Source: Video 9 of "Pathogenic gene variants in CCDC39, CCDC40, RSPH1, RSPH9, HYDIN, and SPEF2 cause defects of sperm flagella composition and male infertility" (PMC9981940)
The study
The authors examine men with variants in genes for parts of the axoneme, the microtubule core shared by motile cilia and sperm flagella. They use genetic testing, semen analysis, high-speed video, immunofluorescence and electron microscopy to ask whether sperm flagella are affected.

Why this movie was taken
It is part of the high-speed video examination of sperm. It most likely shows human sperm from individual SP-32, from an andrology clinic cohort, who carries two SPEF2 variants (one frameshift, one missense). SPEF2 encodes a protein associated with the central pair of the axoneme. Liquefied ejaculate (10 µl) was filmed at 37°C with a 20x or 40x magnification; which one is not stated. Single greyscale panel, no fluorescent marker mentioned. 66 frames; frame interval and scale not given.

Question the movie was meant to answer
How, if at all, do the sperm and their flagella move, and what do the cells look like?

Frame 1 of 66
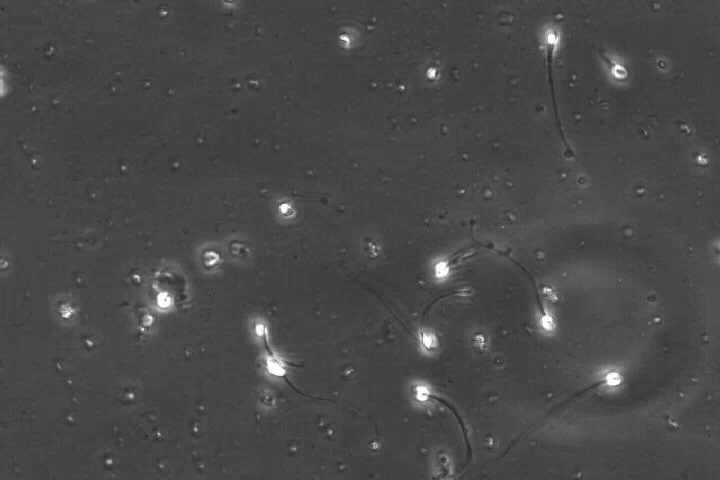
These are human sperm in liquefied semen, each a compact head carrying the DNA and a flagellum whose mitochondria-wrapped midpiece leads into a long principal piece. Along its length runs the axoneme, nine microtubule doublets around a central pair. Dynein arms slide neighbouring doublets, and the central pair, acting through the radial spokes, helps decide which dyneins pull and when, so that sliding becomes a travelling bend that pushes the head forward. SPEF2 belongs to the central-pair apparatus; in other patients, SPEF2 mutations also disrupt flagellum assembly, with malformed tails and a missing central pair (PMC7256033). The movie asks which of these functions fails here, building the tail or beating it.

Assembly has not failed across the board: several sperm carry slender tails many head-lengths long, some gently arched. Other bright, head-like bodies show only a stub or no visible tail, though a tail out of focus, or a round cell or debris, could look the same. Near the centre, one head and a few tails have parallel outlines while neighbouring tails are sharp. A tailless round body has similar ghost outlines, so these are more likely fringes around out-of-focus parts than flagella caught mid-beat. One frame cannot show whether any beat propagates or moves a cell.

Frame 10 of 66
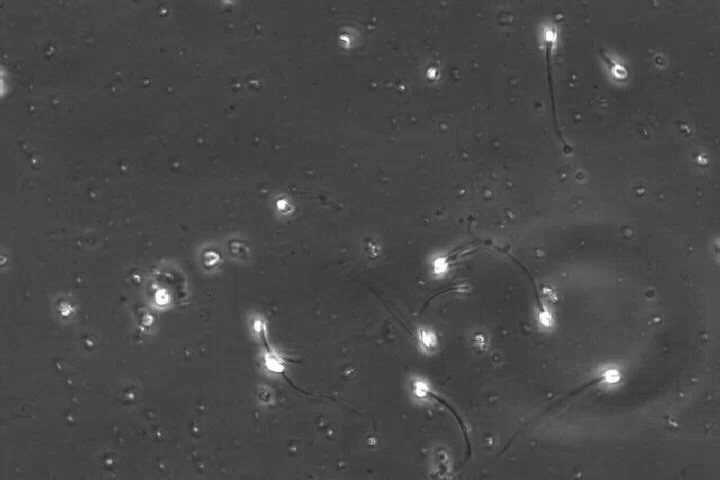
The sperm are mostly being carried by the fluid rather than swimming. Nearly all the long-tailed cells shift by the same small distance in the same direction, about a quarter of a head-length, whichever way their heads point, and some loose particles move with them. Other bodies stay put, including one with a short tail, so this is not the whole field moving; those are probably stuck to the glass.

Most flagella keep their shapes: the arched tails travel with their heads like bent rods, and the doubled outlines near the centre do not change as a beating tail should. One cell differs. The sperm whose tail curls toward a round body advances, pauses for a couple of frames, then advances again, while its neighbours drift evenly. Flow alone should not single out one cell, so its flagellum may be pulling weakly, but this stretch is too short to show a rhythm. So far, tails that were built are not producing propulsion, as a central-pair defect could cause, though dead cells would look similar.

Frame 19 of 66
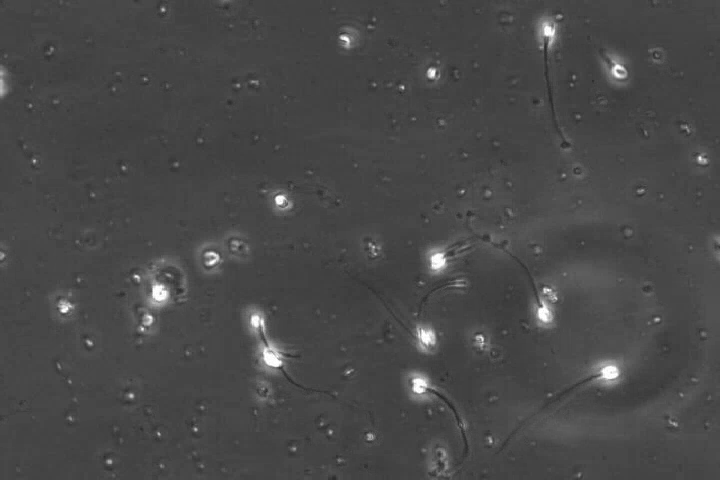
Most sperm keep drifting passively, but one flagellum now shows a weak, rhythmic beat. In the sperm whose tail curls toward the round body, just below a streaked head, the front half of the tail bows out and flattens with a cycle of roughly five to seven frames. The head and the distal tail move the opposite way each time. Because head, front tail and distal tail alternate, the tail is bending rather than rocking as a rigid rod, and the evenly drifting neighbours rule out a pulsing flow. Dynein-driven sliding is the likely cause, so this cell probably still has ATP and working dyneins. Each excursion is only about a tenth of a head-width, and the cell gains no ground on the drift.

The other long-tailed sperm move steadily with arches unchanged and no head wobble, and the stationary bodies hold their places. The streaked head moves less than half as far as its neighbours, while the arched, forked filament beside it keeps pace with the drift. Either the head is partly held or sits in slower fluid near the glass, or the filament belongs to a separate cell. The filament beside the touching pair stays a single line and shows no stroke.

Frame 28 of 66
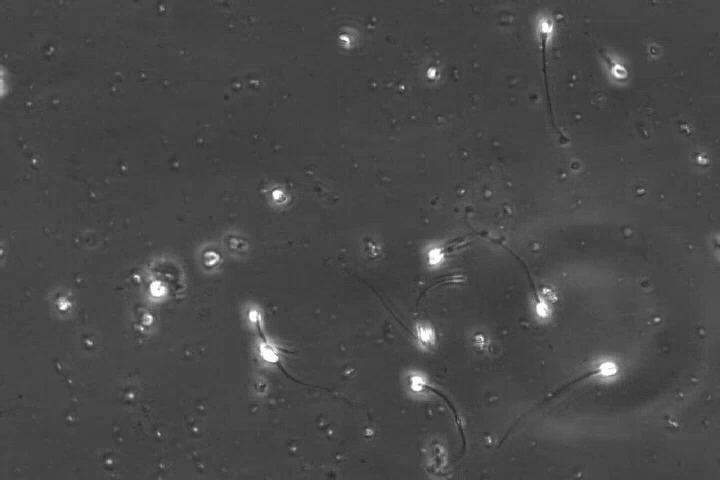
One sperm keeps beating weakly while the rest are carried passively. In the cell just below the streaked head, the front half of the tail bows and flattens about every five frames, with a larger swing than before, and the distal tail moves the other way. The middle of the tail follows the front with about one frame's delay, which suggests that the bend passes toward the tip rather than only flexing in place. Even so, the head only jogs back and forth along the drift. Its dyneins are working and switching, but the bends are far too small to drive the cell, as poor central-pair control might allow; drag from the round body near the tail tip is another possible brake.

Almost all the other long-tailed cells move the same short way, including some whose heads face opposite ways, while several round bodies and the short-tailed cell stay put. Those flagella keep their overall shapes. The streaked-head sperm continues its slow, even creep at less than half its neighbours' pace. Its multiple outlines are steady, without the flicker that a tremble should give, and motionless round bodies have similar outlines, so fringes from an out-of-focus head are likelier than fast vibration.

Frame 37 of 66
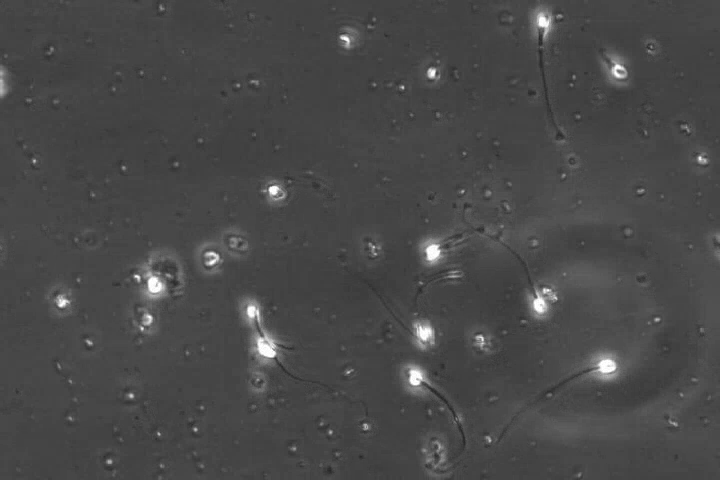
The weak beat in the sperm just below the streaked head reaches its largest swing so far, yet the cell makes no headway. Its front tail flattens near frame 32, bows by frame 34, flattens again by 37, while the distal tail swings the opposite way. The excursion is about a fifth of a head-width, tiny for a flagellum this long. The end of the tail curls under a round body, and the two creep along together. That body may load or hold the tail, so part of the weakness could be mechanical rather than axonemal.

The other long-tailed sperm creep in the shared drift without any rhythm, together with a bright, round, apparently tailless body in the left-hand cluster, while the short-tailed cell and several round bodies stay put. The streaked head keeps moving at under half the pace of most neighbours, so the fluid layer near the glass is probably slower.

A cell near the middle of the field, whose faint tail carries two dark nodules, now shows that tail as a clearer arch, probably as it shifts in focus. Tail absence is therefore easy to overestimate here.

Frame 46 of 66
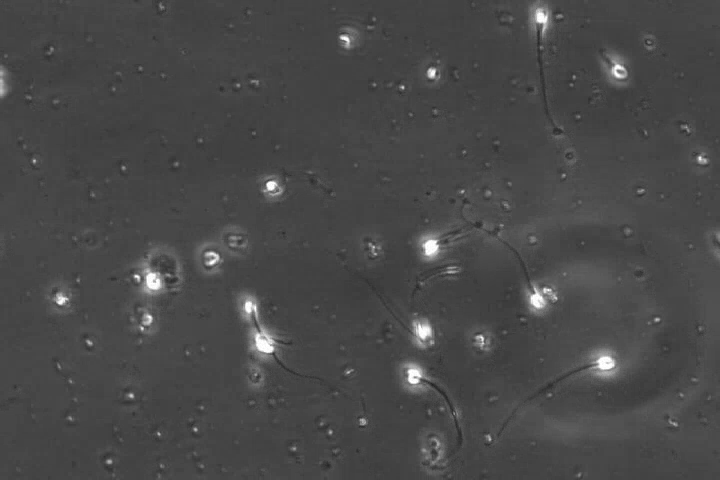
One flagellum goes on beating without propelling its cell, and the other tails stay passive. In the sperm just below the streaked head, the front tail bows and flattens about twice more, with the distal tail in opposition, while the head jogs and then drifts on. The swing is little changed, so the axoneme repeats a small, regular bend rather than building up to a full stroke.

The other long-tailed cells creep the same short way with differently facing heads, while the short-tailed cell and several round bodies hold still. At far right, the tip of a long tail comes up beside a small bright particle and slows, while the head and mid-tail keep drifting, so the tail is becoming a little more bowed. This is slow, one-way bending with no return, which fits a compliant flagellum catching on something, not a dynein stroke.

The short filament beside the touching pair remains one dark line with fainter parallel fringes beside it. It moves steadily with the two heads and shows no twitch.

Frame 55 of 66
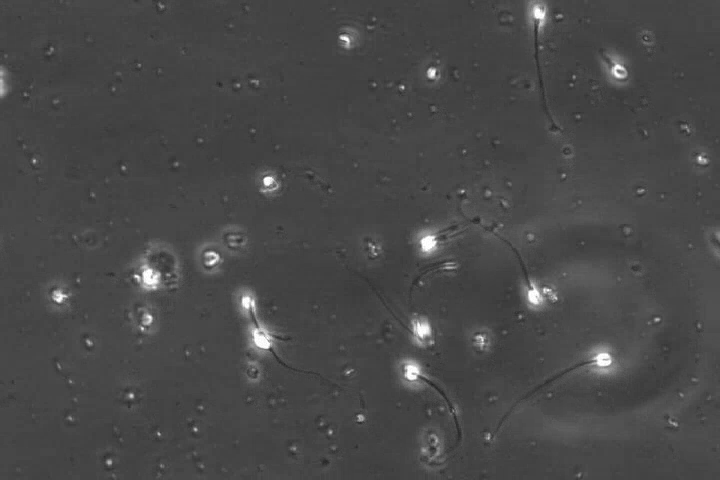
The beating sperm just below the streaked head has lost some of its swing but has not stopped, and the other long tails still produce no force of their own. Its front tail still bows and flattens about twice, with the distal tail opposing it, through a smaller excursion than before. Falling energy, growing drag from the round body at its tail, or a tilt of the beat out of view could each reduce it; the movie does not say which.

The other long-tailed cells creep the same short way whichever way their heads point, while the short-tailed cell and several round bodies stay put. The far-right tail bows more deeply, because its tip is now nearly still beside the small particle while its head drifts on.

The streaked head again lags behind the drift, while the forked, arched filament beside it moves with its neighbours. A long, straight, doubled tail also converges on that head, so the arched filament may belong to another cell, although a two-tailed sperm is possible. The multiple outlines of head and tail stay steady and are probably focus fringes. The filament beside the touching pair shows no stroke.

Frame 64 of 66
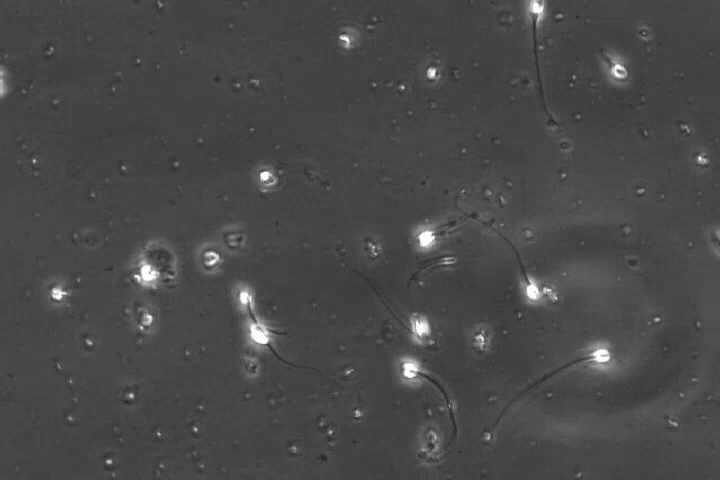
A faint beat persists in the sperm just below the streaked head: its front tail still bows and flattens, and its distal tail still opposes it, through a swing of about a tenth of a head-width. The other long-tailed sperm remain passive, with the fluid carrying heads and flagella the same short way. In the sperm at far right the head drifts while the tail tip, beside a small bright particle, barely moves. That tip is probably weakly anchored, so the flow is bowing the tail further rather than the cell stroking.

The limb of the forked, arched filament that reached toward the streaked head is now hard to see, while the filament drifts further than that head. This slightly favours a separate flagellum or fragment over a two-tailed sperm, though loss of focus could hide a connection. The short filament beside the touching pair remains still relative to its heads.

Overall, long flagella were built here, and at least one axoneme can still bend rhythmically, so assembly and dynein power are not lost in every cell. None swims. That fits weak or poorly coordinated central-pair control, but without a viability test or ultrastructure, the still cells could equally be dead or out of ATP.

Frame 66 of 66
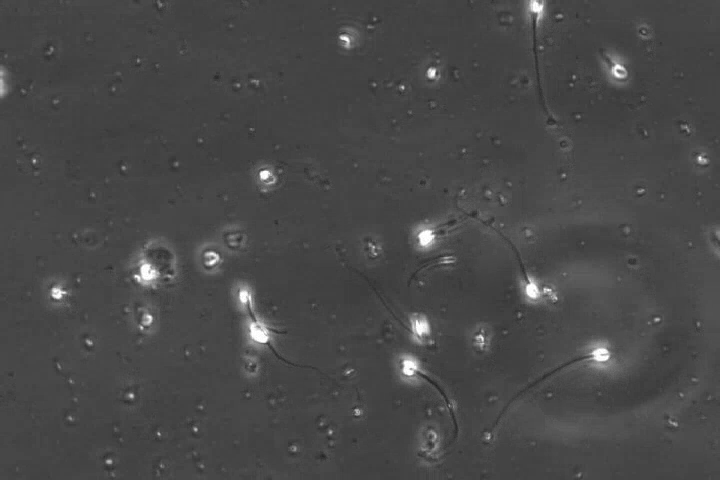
The sperm end the movie drifting, with no cell propelled by its flagellum. The touching pair keeps creeping the same way with its tail curves intact, the short-tailed cell stays put, and the far-right sperm's tail tip still barely moves while its head shifts a little, which again fits weak anchoring. The sperm just below the streaked head also moves on slightly, but this step is shorter than one cycle of its weak beat, so it cannot show whether the beat continues. The streaked head and the forked filament beside it hardly move, so this interval adds nothing about whether they are joined, and the filament beside the touching pair shows no stroke.

The frame interval is unknown. If the recording spans only a fraction of a second, a slow or intermittent beat in the still cells could have been missed. Within that limit, long tails were assembled, one made a small repeated bend, and none swam. A SPEF2-related central-pair defect is a plausible cause, but not one this movie can establish.

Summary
A sperm tail swims when axonemal dyneins slide the nine doublets in a sequence set by the central pair and radial spokes, so that bends travel from midpiece to tip. SPEF2 belongs to that control apparatus, and in other patients its mutation also harms tail assembly (PMC7256033).

Here many long flagella were built, but none propels its cell. From frame 1 to 66 most long-tailed sperm creep the same way whichever way their heads point, nearly two head-lengths in all, carried by fluid, while the short-tailed cell and several round bodies, probably stuck, stay put.

One sperm, just below the streaked head, does beat. Its front tail bows and flattens about every five frames while head and distal tail move the opposite way. The swing peaks around frames 28 to 46 at about a fifth of a head-width, then shrinks. It drifts no faster than its neighbours, and its tail tip curls under a round body that may hold it back.

The far-right tail bows gradually. Its tip drifts at first, slows beside a particle by about frame 46, and then barely moves, so flow is probably bending it. The streaked head moves only about half as far as its neighbours. Frame interval and scale are unknown, so only frame numbers can be given.

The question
Partly. No sperm swims progressively. One makes a small, regular, non-propulsive beat; the other traced tails show no rhythmic bending, only shared drift and slow passive changes. In another movie of the set (Video 1), many sperm swim and their tails visibly change shape within a few frames; the contrast is strong if timing is the same. Several cells have long, slender, arched tails; one has a short tail, and other head-like bodies show none, although defocus, round cells or debris limit that count. Doubled outlines near the centre are probably focus fringes, as motionless bodies have them too. A slow or intermittent beat could be missed if the recording is very brief. The movie does not show why the sperm fail to swim. A SPEF2-related central-pair defect is plausible; death or ATP depletion could explain the still cells but not the beating one, and the match to SP-32 is inferred.

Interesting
1. The single beating cell suggests that dyneins still work, but bend the tail too little. The middle of its tail lags the front by about a frame, hinting at a bend passing tipward, though much of it looks like flexing in place. Residual SPEF2 function, perhaps from the missense allele, is a guess. Confidence is high that it bends rhythmically, moderate on the travelling part, low on the cause. Faster imaging of free cells, a viability stain, and ATP reactivation of demembranated sperm would separate weak control, drag, death and energy failure.

2. The forked filament beside the streaked head seems to part from it: they nearly meet in frame 1, but a gap is clear by frame 66. It may be a headless tail or fragment, suggesting weak head-tail coupling, or simply overlap or defocus. Confidence is moderate that they are separate, low on the cause. Focal stacks and staining for DNA, tubulin and centrin would test this.

3. The upper-right flagellum keeps a dark knob at its tip throughout, and the tail right of centre and a faint mid-field tail carry dark nodules. These could be coiled ends, local swellings from disordered assembly, or attached debris. Confidence is high that they persist, low on what they are. Electron microscopy and counts against control sperm would help.

